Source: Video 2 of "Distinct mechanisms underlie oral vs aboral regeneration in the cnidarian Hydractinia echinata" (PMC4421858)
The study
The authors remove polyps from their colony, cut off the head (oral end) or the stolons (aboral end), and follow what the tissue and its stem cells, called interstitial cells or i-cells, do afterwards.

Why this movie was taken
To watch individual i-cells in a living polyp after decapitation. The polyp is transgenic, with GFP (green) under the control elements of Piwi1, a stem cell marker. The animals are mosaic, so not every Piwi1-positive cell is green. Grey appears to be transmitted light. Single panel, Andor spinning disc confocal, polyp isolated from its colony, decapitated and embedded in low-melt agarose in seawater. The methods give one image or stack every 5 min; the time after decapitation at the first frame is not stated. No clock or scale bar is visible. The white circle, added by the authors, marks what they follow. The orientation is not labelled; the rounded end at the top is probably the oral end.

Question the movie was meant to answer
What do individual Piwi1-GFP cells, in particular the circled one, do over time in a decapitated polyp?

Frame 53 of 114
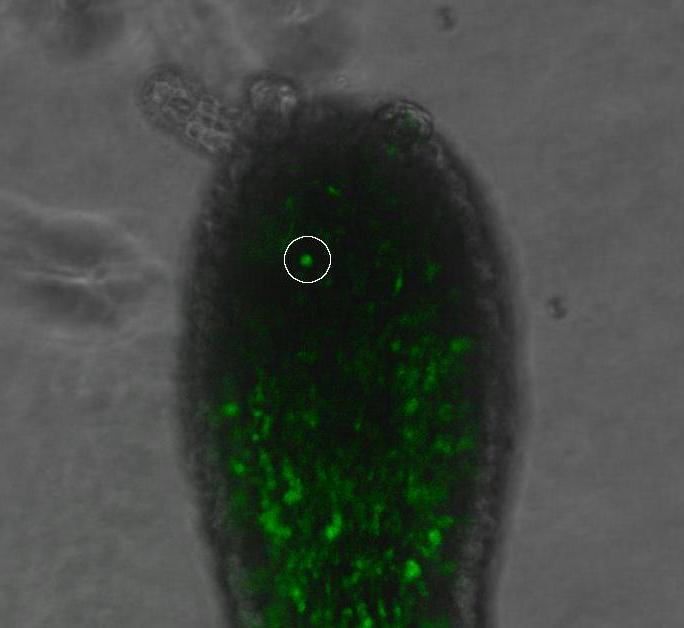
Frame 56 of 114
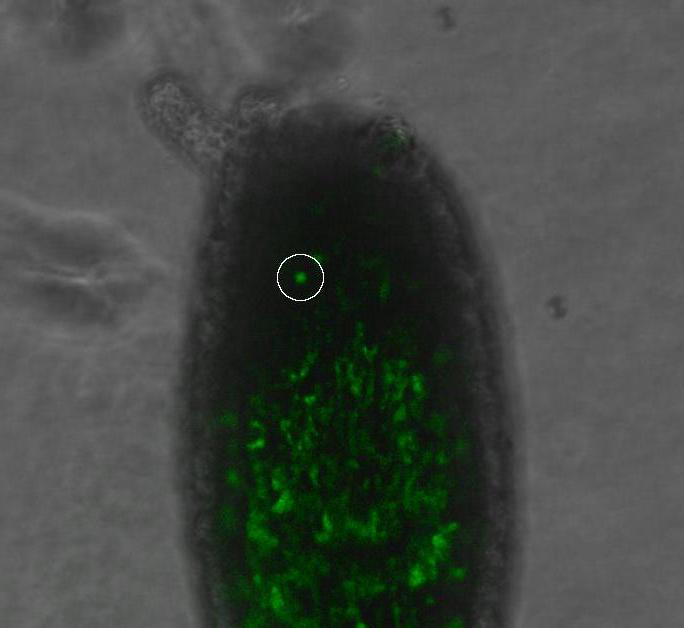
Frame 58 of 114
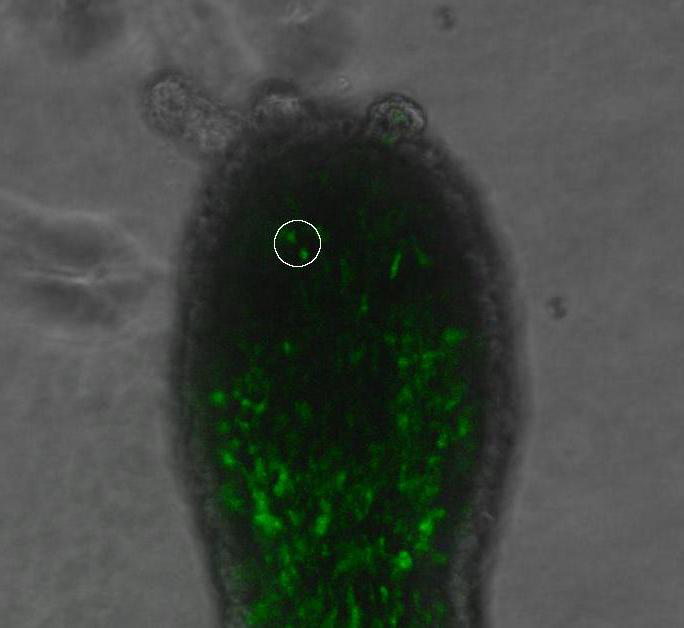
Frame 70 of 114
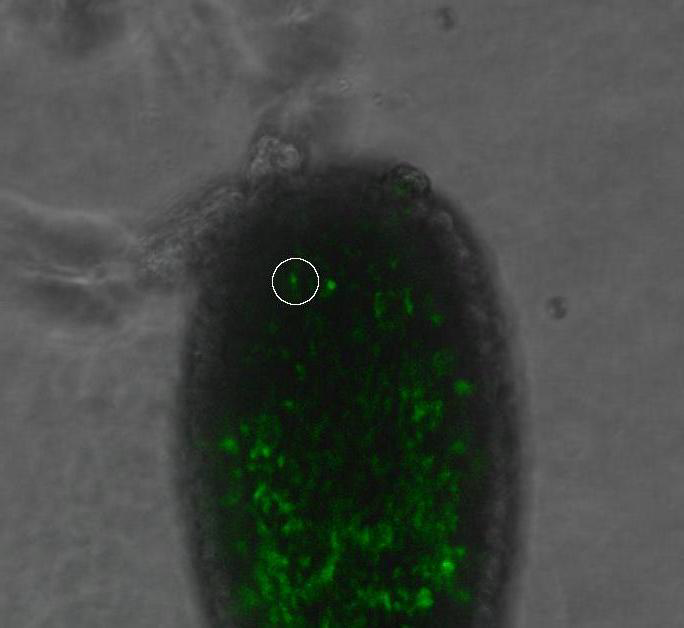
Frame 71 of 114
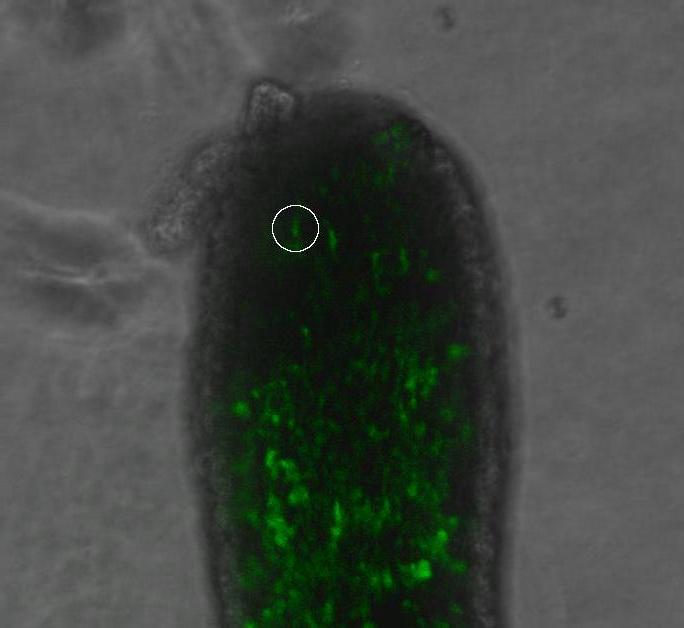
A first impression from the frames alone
A travelled cell rounds up, very probably divides, and one daughter runs orally again. Seen: the round, bright cell of frames 52-56 is two closely spaced smaller spots at frames 58-59, and the circled one gains clear oral ground over frames 70-75. The interval from split to renewed travel is about an hour at the stated rate. Inference: mitosis may be one phase of a migration cycle, so an i-cell can multiply before it reaches the wound. The daughters look unequal in brightness at frames 58-59, but by frame 62 the circled one is the brighter, so the difference is not evidence of asymmetric division. There is no chromosome label.

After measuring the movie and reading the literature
A travelling stem cell divides before reaching the wound
In a decapitated Hydractinia polyp, one green stem cell on its way to the wound slows down, becomes round and very probably divides, and the one half that can be followed later moves on; the source paper already reports this event.

What cannot be tested comes first. There is no chromosome label and no depth, one division was seen in one followed cell, and the second daughter cannot be followed. Mitosis here is therefore an inference from shape, and no general claim about a migration cycle can be made from it.

The observation itself holds. A Piwi1-GFP i-cell that had crossed much of the column becomes compact and round in frames 51-56, is a connected doublet in 57, and is two spots 21-23 px apart in 58-59. A fixed measure over all 114 frames finds its only run of two comparable parts at 57-59; the two other hits are isolated and unequal. In Video 1 the same measure finds 0 splits in 37 frames and recovers 37 of 37 synthetic ones. Green signal is similar before and after the split, but it varies with focus, so this supports division without proving it.

Renewed travel is probable for the followed daughter. Scaled between the band and the tip, her position is 0.62 and 0.635 after the split, then 0.715 at frames 73-78 and 0.74 at 79-84, with SEM below 0.01. A companion that was level with her is left 23-27 px behind. The gain falls on a contraction and tentacle swing, so rotation or parallax may contribute. Whether the companion is her sister is unknown.

The wider reading, mitosis as one phase of a migration cycle, fails to gain support. The cell slowed by about frame 25-30, 20-25 frames before rounding; she was nearly round in 26-39 without dividing; and the followed daughter halts again in 79-102 with no visible division. Slowing and rounding thus occur without division in this same track.

The interval of about an hour is unsecured. Figure 5G's panels match adjacent frames 56 and 57, labelled half an hour apart, while the methods give 5 min. A labelling error, a longer interval or dropped frames would each explain it.

The finding is not new. The paper states that migrating cells stopped, completed mitosis and that the two daughters resumed migration, citing this movie and Figure 5G, where this very cell is shown round and then double. EdU/pH3 staining shows that cells which reached the blastema still divide, and Figure 3C that nearly all mitotic cells are i-cells. What is left is a remark on timing from a single cell. Score low.

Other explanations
1. Two stacked cells that separate (about 5%): for, no stacks; against, a compact round spot becomes a doublet within one frame step, and the only visible neighbour stays separate.
2. Circle moved to another cell after the split (about 10%): for, hand-placed circle and changing focus; against, the upper-left spot can be followed through 59-61.
3. Renewed travel mostly tissue contraction, rotation or parallax (about 20%): for, contraction and tentacle swing at 69-72, one companion only and of uncertain depth; against, the gain survives scaling between band and tip and remains after the contraction.
4. Fragmentation or death (about 2%): the followed spot persists for many frames.

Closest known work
PMC4421858, the source (opened): same movie, same event, same reading; it also says both daughters resumed. New beyond it: only the measured early slowing and the time-label mismatch.
PMC9173746 (passages opened): Hydractinia cells differentiate while migrating orally; RFamide neurons stay put and do not divide after decapitation. No i-cell division in transit in the passages read.
PMC10234598 (passages opened): i-cells migrate between fused colonies and self-renew; no division in transit in the passages read.
PMC9214262 (not opened; abstract opening): division in migrating zebrafish trunk neural crest; other animal.

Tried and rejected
Overlap with the faint neighbour (stays separate). Unequal daughters (brightness swaps). Second daughter: dim at frame 60, then two faint objects share the place in 61-64 and a bright spot is there from 65, identity ambiguous. The companion picker jumps in 58-64 and from 77, so only 65-76 were used. Split measure: synthetic control 37 of 37, but also 2 isolated unequal hits in the main movie. In Video 1 a looser version gave one 13-px fragment at frame 26, below the size limit of the later test. The first, unscaled tip distances mix migration with contraction and were replaced by the scaled position.

